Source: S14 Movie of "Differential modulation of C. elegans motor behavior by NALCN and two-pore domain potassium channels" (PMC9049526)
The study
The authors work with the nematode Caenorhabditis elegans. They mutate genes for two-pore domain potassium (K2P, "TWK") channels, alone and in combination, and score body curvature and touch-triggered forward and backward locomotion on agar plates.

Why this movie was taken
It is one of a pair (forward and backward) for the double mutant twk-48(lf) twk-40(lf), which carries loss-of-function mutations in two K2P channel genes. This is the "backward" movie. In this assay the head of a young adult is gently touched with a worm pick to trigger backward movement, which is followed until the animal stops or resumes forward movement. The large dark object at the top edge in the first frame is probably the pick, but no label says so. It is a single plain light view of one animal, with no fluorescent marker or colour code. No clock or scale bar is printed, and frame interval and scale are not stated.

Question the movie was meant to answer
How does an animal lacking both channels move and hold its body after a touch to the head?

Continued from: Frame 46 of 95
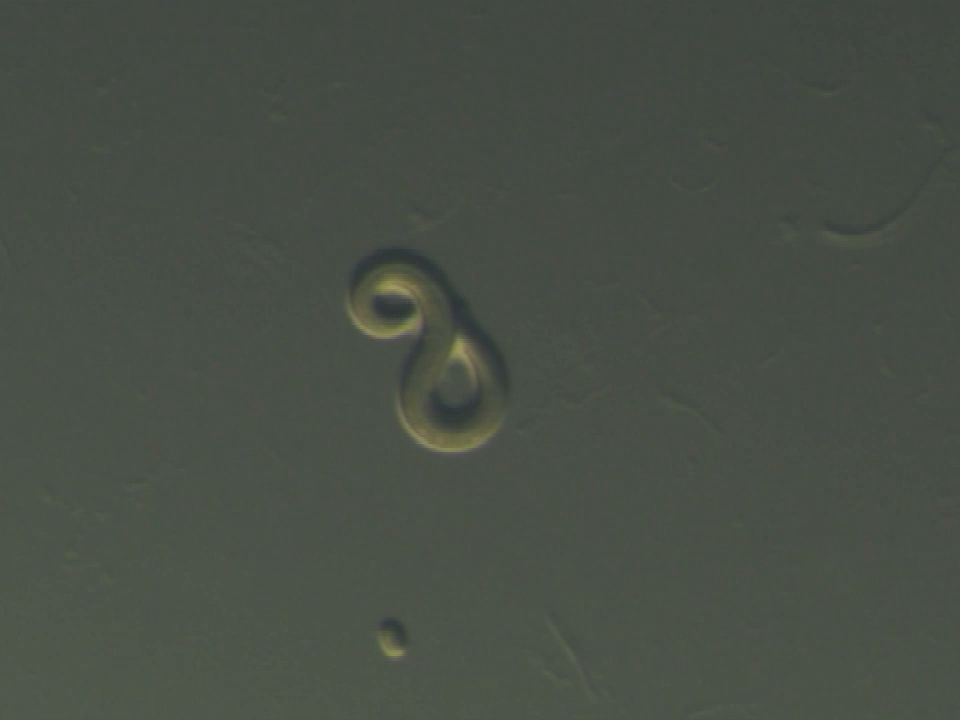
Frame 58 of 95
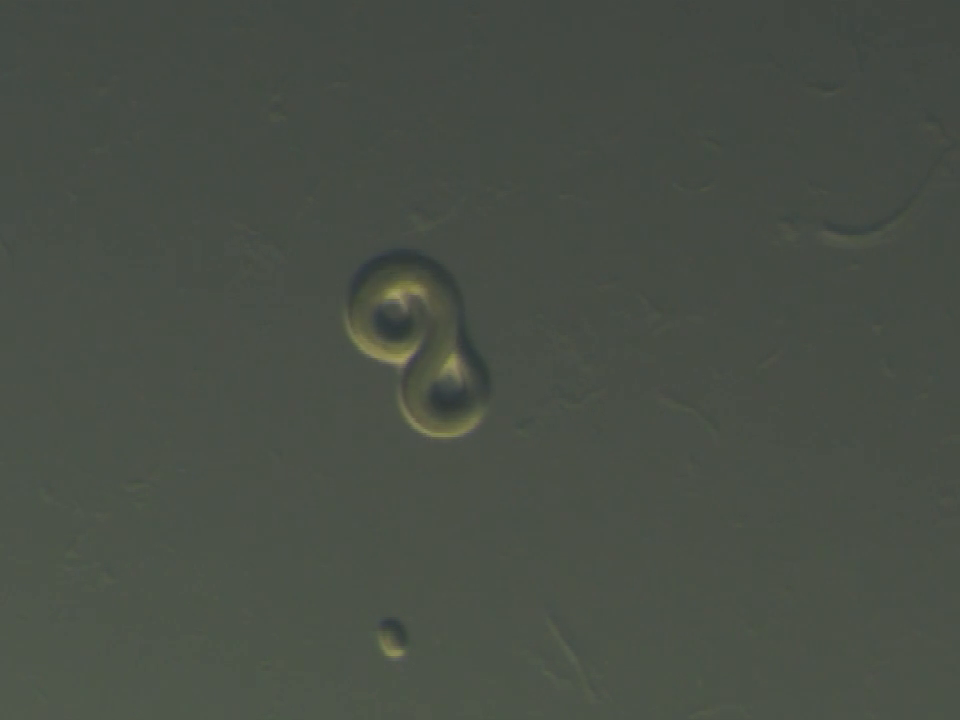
The double mutant is still reversing through its self-contacts. The body keeps feeding steadily from the anterior loop into the tail loop. The anterior loop shrinks as its outer side draws in, while the tail loop enlarges and fills with thicker trunk where thin tail lay before. The tail-side bend thus spreads headward along the body, as expected if A-class motor neurons are still passing contraction forward.

The tail, however, does not start an opposite bend. Its tip slides past the trunk contact and spirals inside its own loop, where a normal backward wave would soon switch sides. Prolonged one-sided excitation of motor neurons or muscle could delay that switch, but the trunk may also simply deflect the tail inward, with fluid film holding it there. Either way, propulsion now goes into coiling, and the worm barely changes place on the agar.

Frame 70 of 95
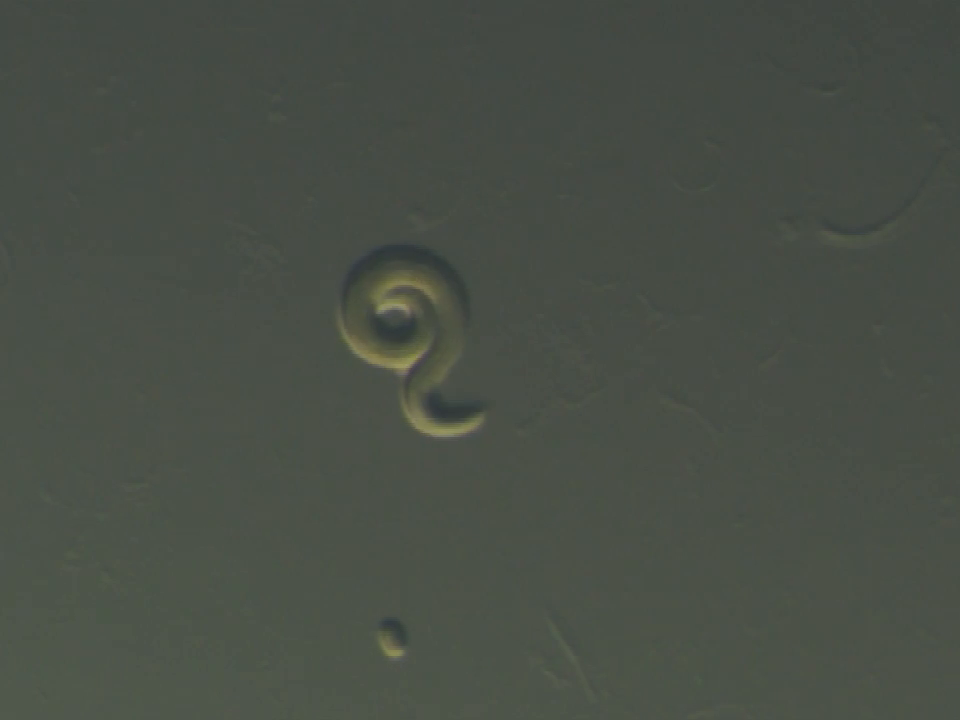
The double mutant is still backing up, but almost all of the movement goes into winding its own coil. The anterior body feeds out of the shrinking head-side loop. The tail loop widens slightly, and the tail slides farther around its inner side until posterior body lies coiled inside trunk. A-class motor neurons are therefore probably still driving the backward wave, yet the tail has not switched to an opposite bend. The surrounding trunk may now be guiding it inward, while prolonged one-sided excitation of motor neurons or muscle remains possible.

The head withdraws slowly along the trunk, then breaks contact and swings outward fairly quickly, leaving an open hook. Continued backward pull may have overcome the fluid film, with neck muscles relaxing or bending the other way to open the hook. Head-to-trunk adhesion was thus temporary. I would not call this a forward restart, because the tail shows no unwinding and no head-to-tail wave is visible.

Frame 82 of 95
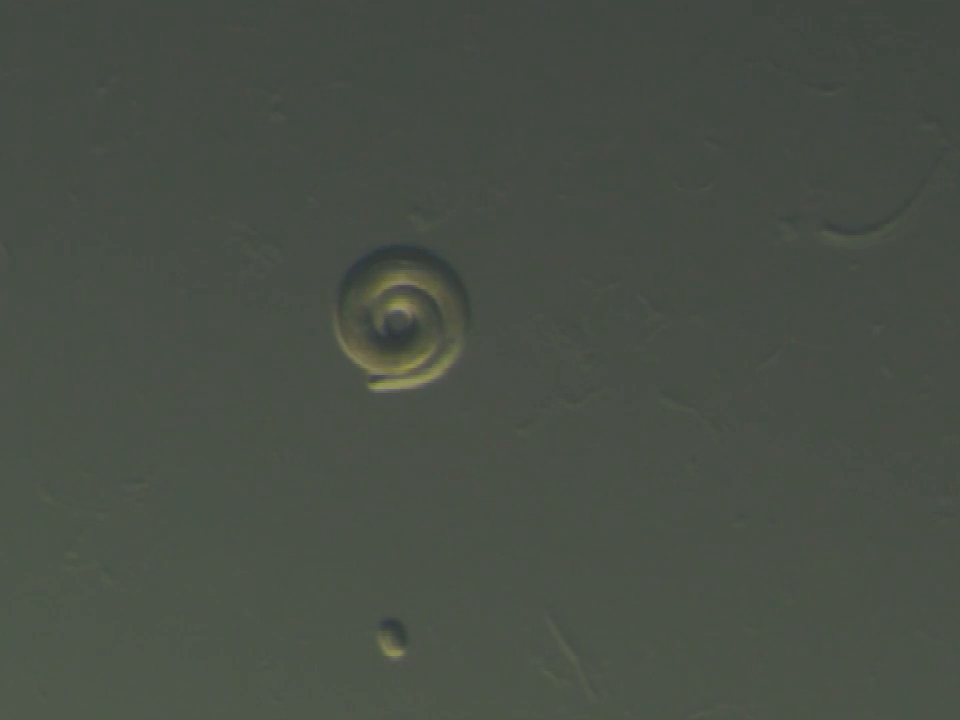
The double mutant has now bent almost its whole body to one side, as the coil's curvature spreads headward through the neck to the head. The head's opposite hook opens first, then the neck straightens, bends the other way and steadily folds the head against the outside of the trunk. In the first half of this sequence the tail still slides a little farther around the centre and the inner space narrows, so backward drive through A-class motor neurons probably continues weakly. The tail then comes to rest while the head is still folding in, so the reversal ends before the head bend does.

The head was free of the coil as it swung, and it went on bending after the tail stopped, so neither trunk guidance nor backward sliding explains all of this bend; muscles on the coil's inner side probably contracted as the opposite side relaxed. In wild-type worms a steep head bend likewise follows the reversal as an omega turn (PMC3614513), so this may be a version of it. Fluid film may have helped close the last gap. With no new opposite bend at the tail, alternation has failed for now, which fits prolonged one-sided excitation of motor neurons or muscle, though trapping of the tail could also prevent it. The coil does not unwind, so forward movement has not resumed.

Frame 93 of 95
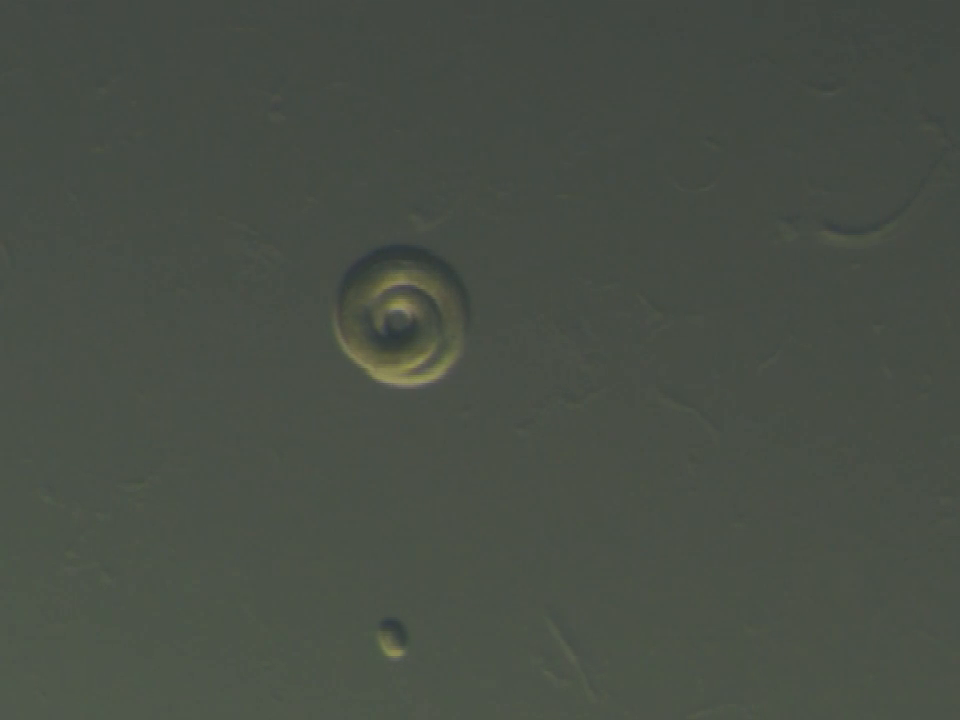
The double mutant's reversal has stopped, with the animal in a closed coil. Only the head still moves: its tip folds in gradually until the narrow gap beside the trunk closes. The tip does not slide back along the trunk, and the tail and central space keep their places throughout, so there is no backward drive left to see even while the head is still closing.

The slow closing fits continued contraction of the neck muscles on the inner side of the coil, though fluid film could also draw the head in. How long the coil is held cannot be read here, because the last few frames repeat one image; sustained one-sided excitation and adhesion are both untested. No unwinding or head-to-tail wave marks a forward restart before the movie ends.

In this animal, losing both channels left reversal initiation and wave spread possible, but the deep bends ended in self-coiling with little travel. Whether motor neurons or muscles are overexcited remains unresolved.

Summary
In wild-type worms, head touch excites ALM and AVM, which engage AVD and AVA (PMC3614513). AVA promotes A-class motor neurons, which are themselves rhythm generators for backward movement (PMC5780044), and bends travel from tail to head. K2P leak channels normally restrain excitability, so cells lacking TWK-48 and TWK-40 should fire more readily. The movie gives no time scale and many frames repeat the one before; frames 1–8 and 91–95 are each a single held image. Times are frame numbers.

The double mutant was already deeply bent at frame 1. Between frames 1 and 9 its body slid about half a body width forward as the pick reached the head, by crawling or by being dragged. The pick lifted off by about frames 11–14; the head pulled back first, and the tail joined in around frames 16–17. From frame 17 the two ends moved back by similar amounts, a third to half a body width per new image. The tail tip turned outward from frame 17 and made a full opposite bend by frame 34. At frames 41–42 both ends met the trunk. From frames 46 to about 77 the trunk fed into the tail loop and the tail spiralled inside it. The tail stopped by about frame 81, while neck and head went on bending to the same side and closed the coil by about frame 90. Forward movement did not resume.

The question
The movie answers partly. This animal can reverse after head touch and pass bends headward (frames 16–34), so losing both channels does not abolish the backward circuit. It holds deep bends before, during and after reversal, and backward drive ends in self-coiling: its centre moves less than a fifth of a body length. In the study's wild-type backward movie, one worm moves about four-fifths of a body length over a similar number of frames, with shallower bends, and coils only in a turn at the end. In the twk-40(lf) backward movie the bends are deep, yet the worm keeps alternating and travels. These are single animals, so the comparison suggests, but cannot prove, that the added loss of TWK-48 worsens coiling. Strong or prolonged excitation of one side fits, but the trunk guiding the tail and fluid-film adhesion could contribute. No movie shows whether interneurons, motor neurons or muscles are overexcited.

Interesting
1. The tail made one opposite bend (frames 17–34), then stopped alternating and spiralled inward (frames 46–77). Posterior A-class neurons may fail to switch sides, or the trunk may trap the tail. In the double mutant's forward movie the body also closes a tight ring but then crawls out of it, so self-contact does not always trap this genotype. Sure of the event, unsure of the cause. Image calcium in dorsal and ventral A neurons and muscles, and repeat in liquid, where adhesion is absent.

2. The free head swung outward, then bent to the coil's side and kept bending after the tail had stopped (frames 67–90), so neither trunk guidance nor backward sliding fully explains it. It may be an omega-like turn added to an already coiled body; the wild-type movie also ends its reversal in a head coil. Fairly sure of the movement, unsure of its identity. Mark the ventral side and silence the SMD and RIV neurons, whose activity follows turn angle (PMC13246447).

3. Reversal stopped without a forward restart. The backward circuit may stay active and block the forward one, or the worm may simply be stuck or about to leave the coil. Low confidence, since the movie ends as the coil closes. Record longer, image AVA and AVB calcium, and rescue each channel in AVA, motor neurons or muscle.

